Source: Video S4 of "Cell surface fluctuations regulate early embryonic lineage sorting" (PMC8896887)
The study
The inner cell mass of the mouse blastocyst contains precursors of the epiblast (pEPI) and of the primitive endoderm (pPrE), which start intermixed and later separate. The authors compare mechanical properties of the two cell types and ask which could account for the sorting.

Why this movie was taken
It is one of a set of recordings of single cells. A pEPI cell, isolated from an E3.75 mTmG+/- Pdgfra-H2B-GFP/+ embryo and apparently untreated, sits on a poly-D-lysine-coated dish. Left: bright field. Right: fluorescence, with the membrane reporter (mTmG, tdTomato) apparently shown in white and Pdgfra-H2B-GFP, a nuclear reporter of the PrE lineage, in green; cells with low GFP were classed as pEPI. Confocal, one middle section, every 10 s for 5 min; clock in min:s. Scale bar 5 µm.

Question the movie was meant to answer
How does the outline of this cell behave over five minutes?

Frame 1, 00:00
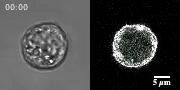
This inner cell mass cell, taken from its neighbours, has rounded up into a near-circle about 14 µm across, the shape expected when cortical tension pulls evenly against internal pressure and adhesion to the dish does little to spread it. Its surface consists of the plasma membrane, tethered by linkers such as ERM proteins to a thin actomyosin cortex. In other cells, myosin contraction raises pressure in the cytoplasm, and where the cortex tears or the membrane detaches, a bleb swells within seconds and is drawn back once a new cortex assembles and contracts. The recording probes how much the surface fluctuates by itself, without cell contacts; such differences between pEPI and pPrE cells might help them sort.

At this moment the cell shows no clear bleb: its outline is smooth in bright field and the mTmG rim is continuous, with only slight unevenness. The reporter also forms a band thicker than a single membrane, with a dense patch at one point, probably from submembrane vesicles or folded membrane, though blur adds width. The large membrane-poor interior is probably mostly nucleus, and its faint Pdgfra-H2B-GFP fits the low-GFP pEPI class. Neither cortex nor myosin is labelled, so tension can only be inferred from shape.

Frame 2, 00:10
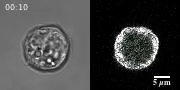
The cell keeps its rounded form, but its surface is probably beginning to deform on a small scale. In bright field the smooth outline now has a shallow kink along one edge beside a broad, low bulge, and the mTmG rim there dips slightly between two raised stretches. This could be a local imbalance between cortical tension and internal pressure, with the surface yielding a little where the cortex is weaker or less firmly attached. No rounded, cytoplasm-filled bleb stands out, and the change is close to the limit of this blurred section, so it needs to persist or grow before it counts as an event.

The dense mTmG patch has become looser and less intense, perhaps because submembrane vesicles or folds rearranged or left the plane. The whole cell also moved about 0.8 µm in both channels, without measurable turning of its granules, though some of them changed in appearance. This may be sliding on weak adhesion, or stage and focus drift; it is not evidence of migration.

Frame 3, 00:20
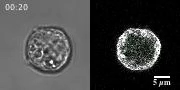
The cell keeps its size and near-round form, so cortical tension and internal pressure still appear close to balanced, while small deformations at its surface come and go. The shallow mTmG dip seen ten seconds ago has largely flattened, so it did not grow into a bleb. The bright-field outline now has slight corners at two places along one flank, one near the earlier kink and one new. The mTmG rim matches the first only weakly and the second hardly at all. If real, these are probably brief local differences in cortical tension or membrane attachment, with the cortex resisting further bulging, but out-of-focus edges could produce them too.

The cell again moved about 0.8 µm in both channels, and its interior turned by some 6° about the centre. One ring-shaped vesicle or vacuole lagged, so slight rolling or cytoplasmic rearrangement may accompany the slide, though focus drift could contribute. The submembrane mTmG patches also redistributed, probably through vesicle movement, with noise adding to the change.

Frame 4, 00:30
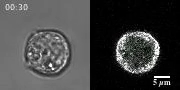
The cell holds its size and near-round shape, but part of its surface now looks persistently deformed. Both bright-field corners remain and move with the cell, with the lower one somewhat sharper. Persistence makes chance flicker less likely and suggests that they bound one broad, low bulge along this flank. The cortex there may be slightly weaker, or the membrane less firmly held, so that internal pressure pushes it out a little. The mTmG rim supports this only weakly: it curves gently between the corners and runs straighter below the lower one. No rounded, cytoplasm-filled bleb has formed, and an out-of-focus edge could also look this way.

The whole cell moved about 1 µm in both channels, and this time the ring-shaped vacuole and the granules travelled together. That favours drift or sliding over the rolling suggested earlier. The denser submembrane mTmG patch has thinned out, probably because vesicles moved or left the section.

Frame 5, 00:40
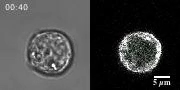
The cell still carries both corners on this flank, so the surface deformation persists, although its edges look softer. In bright field the upper corner is fainter and the lower one blunter, but both are still where they were relative to the rest of the cell, and neither has swollen into a bleb. A long-lived shallow irregularity of the cortex or membrane fits better than a brief fluctuation; slow relaxation, with cortical tension pulling the membrane back, remains possible.

The mTmG outline is a few tenths of a micrometre smaller while the bright-field size holds and its dark rim broadens, so a slightly different focus or section is likelier than shrinkage and could itself soften the corners. A submembrane mTmG patch on the far side looks denser, probably vesicles gathering or coming into the plane. The cell and its granules again shifted together, by roughly 0.8 µm and without turning, still more like drift or sliding than migration.

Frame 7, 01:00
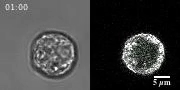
The cell keeps its near-round shape, but its surface has flattened along a short stretch of the flank that carries the lower corner. For the first time both channels agree reasonably well: the mTmG rim there runs as a thin, nearly straight line about 2-3 µm long, and the bright-field edge is also flattened. This strengthens the case for a real local deformation. The cortex there may be pulling slightly harder, or the membrane may be held more tightly, but no bleb has formed.

On the same side of the cell, mTmG-rich material has spread inward from the rim over 20 s, and the membrane-poor region, probably nucleus, now looks smaller and off-centre. Since the start the mTmG outline has narrowed from about 14.4 to 13.4 µm while the bright-field size holds, so the section has probably moved away from the cell's widest plane and now passes through more peripheral membrane; vesicles gathering there is the alternative. The cell moved about 1.2 µm in both channels, mostly in the last 10 s, and turned by about 8° in the same step, as a weakly attached cell could if it slipped or rolled slightly.

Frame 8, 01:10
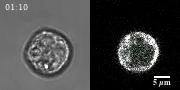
The cell has turned by about 15° in the plane of the section, carrying its surface irregularities with it. The interior and the outer zone turned by similar angles, and a bright granule near one edge moved about 1 µm farther than the ring-shaped vacuole on the other side, as turning would produce. The cell also moved nearly 2 µm in both channels, its largest step so far. Stage or focus drift alone cannot turn a cell, so slipping and rolling on weak adhesion is likely; fluid movement in the dish could drive it.

The two bright-field corners seen since 00:20 have moved round by about the same angle, and the flank between the upper one and its neighbour looks straighter. They therefore belong to the surface rather than to a fixed optical edge, although the diffuse mTmG rim does not show them clearly. The thin, straight mTmG stretch of ten seconds ago is now granular and curved, so that local imbalance of cortical tension or membrane attachment, if real, probably relaxed within about 10 s. No bleb has formed. The mTmG-rich material inside the rim remains, more diffuse, on the same side, and the probable nucleus still lies off-centre.

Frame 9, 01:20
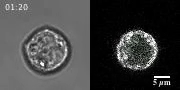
The cell continues to turn in the same sense, by roughly 10°, and its surface now looks more angular. The ring-shaped vacuole, the bright granule and a granule on another flank all moved round together relative to the cell's centre, and the outer zone turned by the same angle. Whole-cell turning on weak adhesion explains this better than cytoplasmic flow. The cell also moved about 0.7 µm.

The blunt bright-field corner persists and again moves in the same sense, so it is a deformation fixed in the surface that has now lasted about a minute. On the other side of the cell, the mTmG rim has straightened over about 5 µm and meets a second blunt corner, with weaker bright-field support. Cortical tension may be uneven there, but a changed section could contribute. The bright-field size holds and no bleb has formed.

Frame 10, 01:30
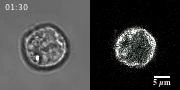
The cell goes on turning slightly, and deformations keep appearing and relaxing around its surface. Relative to the cell's centre, the bright granule moved round by roughly 15° and a granule on another flank by somewhat less, both in the same sense as before. This strengthens the case for turning on weak adhesion, though the unequal angles suggest that tilting or cytoplasmic flow adds to it. The whole cell also moved about 1 µm.

The sharp mTmG corner of ten seconds ago has rounded off, and the straight stretch beside it is less regular. A new straight stretch, about 4-5 µm long, has formed on the adjoining flank and ends in a distinct corner; in bright field that flank is only slightly flattened. Turning in the observed sense would not carry the old facet there, so local cortical tension or membrane attachment has probably changed, unless the section shifted. Inside it, mTmG outlines a thin crescent, probably folded membrane or vesicles next to the probable nucleus. No clear bleb has formed.

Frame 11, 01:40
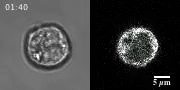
The cell keeps turning on its weak adhesion, and some of its surface features turn with it. Relative to the cell's centre, the bright granule moved round by roughly 10°, with a probable counterpart of the opposite granule moving a similar amount, in the same sense as before. The mTmG crescent and the long-lived blunt bright-field corner on another flank followed by similar angles, as did a small break in the bright-field edge that opened at 01:30. Shared movement at widely separated places favours turning of the whole cell over cytoplasmic flow, though tilting may contribute. The cell also moved about 0.7 µm.

The straight mTmG stretch of ten seconds ago has bowed outward into an arc and its sharp corner has gone. Cortical tension there has probably evened out, letting internal pressure round the membrane again, although bright field still shows that flank rather straight, so a changed section remains possible. The crescent outlasted the facet, so it probably contains internal or folded membrane rather than reflecting that brief flattening. No clear bleb has formed.

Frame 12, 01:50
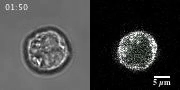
The cell has turned back slightly, by about 8°, after turning steadily the other way for 50 s. The bright granule and the outer zone of the cell both show the reversal, so this looks like a rocking of the whole cell on weak adhesion, perhaps with some tilt, rather than continued rolling. The cell also moved about 1.3 µm in both channels.

In mTmG the slight elongation and angularity of ten seconds ago have lessened, so internal pressure and cortical tension look more evenly balanced; the area of the section is unchanged. The small bright-field break of the last 20 s is no longer clear.

On the flank with the thickest mTmG band, bright field shows more distinctly an inner line set 1-2 µm inside the edge, enclosing a narrow pocket. The outer contour there has a corner just beside the pocket but no rounded bulge, so folded membrane or a peripheral compartment is likelier than a bleb; a shallow bleb cannot be excluded. Vacuole-like bodies on the opposite side, near mTmG-rich material, look sharper, which also suggests tilt or refocusing.

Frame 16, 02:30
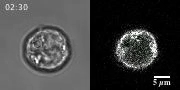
The cell rocks back and forth and its surface keeps deforming and relaxing, perhaps under uneven cortical tension. It turned back by a further 8° at 02:00, then forward by about 10° at 02:10 and a few degrees more by 02:20, after which it nearly stopped; because these turns largely cancel, the lower bright granule ends close to its starting angle. By 02:10 the mTmG rim had flattened along two flanks, with a corner between the lower one and its neighbour; by 02:30 that corner has softened. In bright field, the blunt corner beside the thick mTmG band sharpened briefly at 02:00, then softened. By 02:20 a small kink is clear in the bright-field edge and persists, close to where the break seen at 01:30-01:40 would lie after the turning, so it may be the same feature. mTmG shows no matching indentation, so it may be out-of-focus surface. No clear bleb has formed.

The inner line beside the thick mTmG band has gone without a bulge, which makes a bleb there less likely; tilt or rearranged internal membrane fits better. On the opposite side, a ring-shaped body in bright field coincides with a newly distinct mTmG-poor spot, probably the lumen of a fluid-filled vacuole. The cell moved only about 0.5 µm net in 40 s, so drift or slipping has slowed.

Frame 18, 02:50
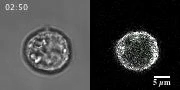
The cell is becoming slightly elongated, and one small surface irregularity is changing place along its edge. Near 02:10 the bright-field outline was almost circular; by 02:40-02:50 it is about 7-8% longer than wide, and mTmG shows a slightly greater elongation along a similar axis. Cortical tension may have become less even around the surface, or a slightly non-spherical cell may have tilted.

The bright-field kink noted at 02:20 has become a narrow break in the dark edge and moved about 2 µm around the surface, roughly 16° about the cell's centre, while the rest of the cell turned about 6°. Turning therefore explains only part of it; the remainder, a little over 1 µm, could be travel along the cortex or tilting. The mTmG rim shows at most a faint dip nearby, so this may be a shallow fold or an out-of-focus surface feature.

At 02:40 the mTmG outline was briefly more angular; by 02:50 the straighter flanks had mostly softened, though noise contributes. The ring-shaped vacuole has lost sharpness while the lower granule resolved into two rounded bodies, which favours tilt or a changed focal plane. No bleb has formed, and the cell moved only about 0.5 µm.

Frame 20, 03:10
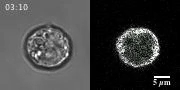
The cell keeps its size and is probably still not blebbing, but cortical tension or membrane attachment again looks uneven around part of its surface. By 03:00 the mTmG rim forms a corner below its thickest band. At 03:10 that corner remains, and a straighter stretch runs from it to a second blunt corner at the adjoining pole. Bright field shows that flank only slightly straightened, so a changed section may exaggerate the facet. On the opposite flank the rim has a faint dip, too shallow and brief to count yet.

The travelling bright-field break stopped about where it was relative to the cell's centre and is now less open, with no bulge. Granules on both flanks kept their angles. The cell moved about 1 µm, mostly after 03:00, when ring-shaped bodies sharpened and the mTmG-rich band beside the break thickened. Slight tilt or refocusing, bringing vacuoles and submembrane vesicles into view, explains this better than sudden membrane trafficking.

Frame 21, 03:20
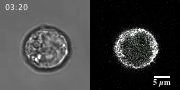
The cell swings back on its weak adhesion by about 12°, in the sense opposite to its sustained turning at 01:00-01:40, and its surface irregularities are carried along. The bright lower granule, a granule on the far flank and the dense mTmG patch near the top all moved round the cell's centre in this sense. The bright-field kink moved about 1.3 µm along the edge, roughly the same angle, so this time whole-cell turning can explain its movement without travel along the cortex. The fading of the ring-shaped bodies suggests some tilt or refocusing too.

The cell remains slightly elongated, by about 7-8% in both channels, and the long axis of its bright-field outline swung by a similar angle. The elongation therefore belongs to the cell rather than to the imaging. The two mTmG corners and the straighter stretch between them persist, shifted the same way by only about 7°. This favours a real facet in the surface, perhaps under uneven cortical tension or membrane attachment, over noise. The faint dip on the opposite flank cannot be followed reliably. Cell size roughly holds, with no clear bleb, and the cell moved about 0.6 µm.

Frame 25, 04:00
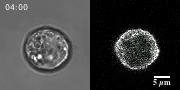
The cell rocks back at 03:30 by about 11°, almost cancelling its last turn, swings slightly the other way at 03:40 and then nearly stops, while it keeps its mild elongation. Such to-and-fro turning fits loose attachment, or fluid moving it, better than directed rolling. In both channels it stays about 8-10% longer than wide, with the mTmG outline drawn out most at its two ends and flatter along the flanks between. This shape has now lasted more than a minute, so it is not a brief fluctuation; uneven cortical tension could hold it, or a non-spherical cell may be lying tilted.

Smaller mTmG deformations are brief. A shallow dip appeared on the upper flank at 03:30, and a small step beside the lower pole at 03:50; each had gone by the next frame with no clear bright-field counterpart, so noise or a changed section could explain them. The lower corner of the facet noted at 03:20 has rounded off. The bright-field kink faded at 03:30 and is no longer distinct from 03:40. No clear bleb has formed.

By 04:00, mTmG outlines an oval, membrane-poor pocket just inside the rim. Dark round bodies lie at about the same place in bright field, so this is probably a group of vacuoles rather than a bleb, whose outer contour would bulge. The cell moved back and forth by about half a micrometre, with little net displacement.

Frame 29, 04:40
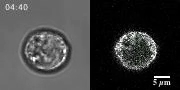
The cell develops a clearer surface deformation, which then mostly relaxes, on top of its lasting elongation. From 04:10 to 04:30 the corner that remained at one pole sharpens in mTmG, standing out by about 0.8 µm, and by 04:20-04:30 the flank above it is straighter in bright field too. Agreement between channels over 20 s makes a real facet likely, perhaps where cortical tension or membrane attachment is uneven. By 04:40 the mTmG corner has softened, while a blunt bright-field corner persists and the outline is still about 11% longer than wide. Inside the corner, mTmG briefly outlines a small loop, probably folded membrane or vesicles; the contour is angular rather than swollen, so a bleb is unlikely. The cell also turned by about 14° at 04:30 and half-way back at 04:40; its long axis swung with it, so the elongation is carried by the cell.

Over the last 20 s mTmG-rich material appears deeper inside the opposite upper flank, and the probable nucleus looks off-centre again. By 04:40 the mTmG outline is about 0.6 µm smaller than at 04:00, while the bright-field size holds and the vacuole and granules blur. A changed section, with possible tilt, therefore fits better than shrinkage or rapid membrane uptake.

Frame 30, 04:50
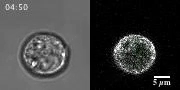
The cell stays slightly elongated, about 8-10% longer than wide, and still without a bleb, so cortical tension and internal pressure remain close to balanced. The blunt mTmG corner at one pole has softened, but the rim beside it runs fairly straight for about 5 µm toward the upper flank. Bright field shows little matching flattening, so this may reflect the section rather than locally higher tension. A break has opened in the bright-field edge, with no clear mTmG indentation. It lies about 70°, or some 8 µm along the surface, from where the earlier kink faded, so it is probably a new feature rather than the old one returning.

The mTmG outline has regained a few tenths of a micrometre in one direction while granules and round bodies have sharpened. This supports a changed section rather than shrinkage. The faint Pdgfra-H2B-GFP signal now seems concentrated in a smaller, off-centre, membrane-poor area, probably the nucleus, with scattered membrane beside it.

The cell moved about 1.3 µm in both channels, while its interior turned by no more than a few degrees, so drift or slipping outweighs turning here.

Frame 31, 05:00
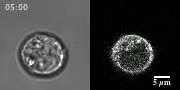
The cell ends the recording without a clear bleb, but it is slightly elongated rather than as round as it began. Its outline is still about 10% longer than wide in both channels, a shape held since about 02:40. In mTmG the section is about 13 µm across against 14.4 µm at the start, while the bright-field outline has not shrunk, so the section has changed rather than the cell's volume. The stretch of rim that ran straight toward the upper flank is now more curved, and the blunt corner has faded; bright field changes little, so this is at most a slight relaxation.

The new bright-field break persists and turned with the cell by a few degrees, and in both frames a small ring-like mTmG spot lies at or just inside it. This suggests a local membrane fold or a vesicle at the surface, although the spot is close to the noise limit. Two other internal mTmG spots kept their places relative to the cell, so some of this membrane is real. The cell moved about 0.7 µm and turned about 6°.

Over five minutes, this cell's outline showed shallow facets, corners and a lasting mild elongation, but no clear bleb in this section. Whether such modest fluctuations distinguish pEPI cells requires comparison with pPrE cells.

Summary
In a detached, rounded embryo cell, an actomyosin cortex under the membrane is thought to balance internal pressure, and a bleb forms where that support fails. Neither cortex nor tension was measured here.

The cell started near-round and about 14 µm across (00:00). Two shallow bright-field corners appeared by 00:20 and turned with the cell; one lasted until about 01:40. Other facets were shorter, mostly 10-40 s: a flattening at 01:00, mTmG facets at 01:20-01:30, a two-cornered facet at 03:10-03:20, and a clearer corner, standing out about 0.8 µm, at 04:10-04:30. From about 02:40 to the end the cell was also mildly elongated, by 7-11% in both channels. No clear bleb appeared.

The cell turned steadily by roughly 55° between 00:50 and 01:40, then rocked back and forth by 8-14° (01:50-02:10, 03:20-03:30, 04:30-04:40). It ended about 3 µm from its start. Weak adhesion with drift or slipping explains this better than migration.

The mTmG section narrowed to about 12.8 µm by 01:40-02:10, widened to 13.5 µm by 03:30-04:00 and narrowed again, while the bright-field size held. A changing section or focus fits this better than shrinkage and swelling.

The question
The movie answers the question partly. In the imaged section, this presumed pEPI cell kept a smooth, near-round to slightly elongated outline for five minutes, with modest facets and no clear bleb. The frame at 00:00 shows the smooth form, 01:00 and 04:20-04:30 the local deformations best supported by both channels, and 04:40 the elongation.

Companion recordings made the same way show what a bleb would look like: another low-GFP cell, whose treatment is uncertain here, repeatedly forms rounded, membrane-outlined blebs reaching about 1.5 µm, and high-GFP cells bleb too. Nothing of that kind is seen here. The contrast with the other low-GFP cell means that one cell cannot show what is typical of pEPI cells, or whether it matters for sorting. Noise, turning and a changing section limit measurement, and blebs above or below the plane would be missed.

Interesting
1. The mild elongation lasted over two minutes, and its bright-field axis swung with the cell at 03:20 and 04:30, so it belongs to the cell. Uneven cortical tension could hold it, or a non-spherical cell may have tilted. Confidence is good for the shape and low for the cause. Test with 3D imaging of membrane and myosin.

2. Granules and surface features turned together by roughly 8-15° per 10 s, first in one sense and later to and fro. Weak, patchy attachment could allow this; medium flow could drive it. Confidence is good for the turning. Test with fixed beads beside the cell and stronger adhesive coatings.

3. A small bright-field break moved about 2 µm along the edge from 02:20 to 02:50, only about a third of it explained by turning, then was carried with the cell at 03:20 and had faded by 03:40. It may already have been present at 01:30-01:40. Another break, some 8 µm away, was present at 04:50-05:00 beside a ring-like mTmG spot. These may be membrane folds or local cortical changes. Confidence is low, because mTmG showed no clear indentation. Test with fast 3D imaging of membrane, actin and myosin, with and without myosin inhibition.

4. mTmG-rich material lay unevenly inside the cell, with the probable nucleus off-centre (01:00-01:40, 04:40-05:00). Internal signal tended to rise as the section became smaller, so a view away from the widest plane explains part of it; an endosome or Golgi cluster is possible. Confidence in its identity is low. Test with 3D imaging of DNA, Golgi and endosome markers.

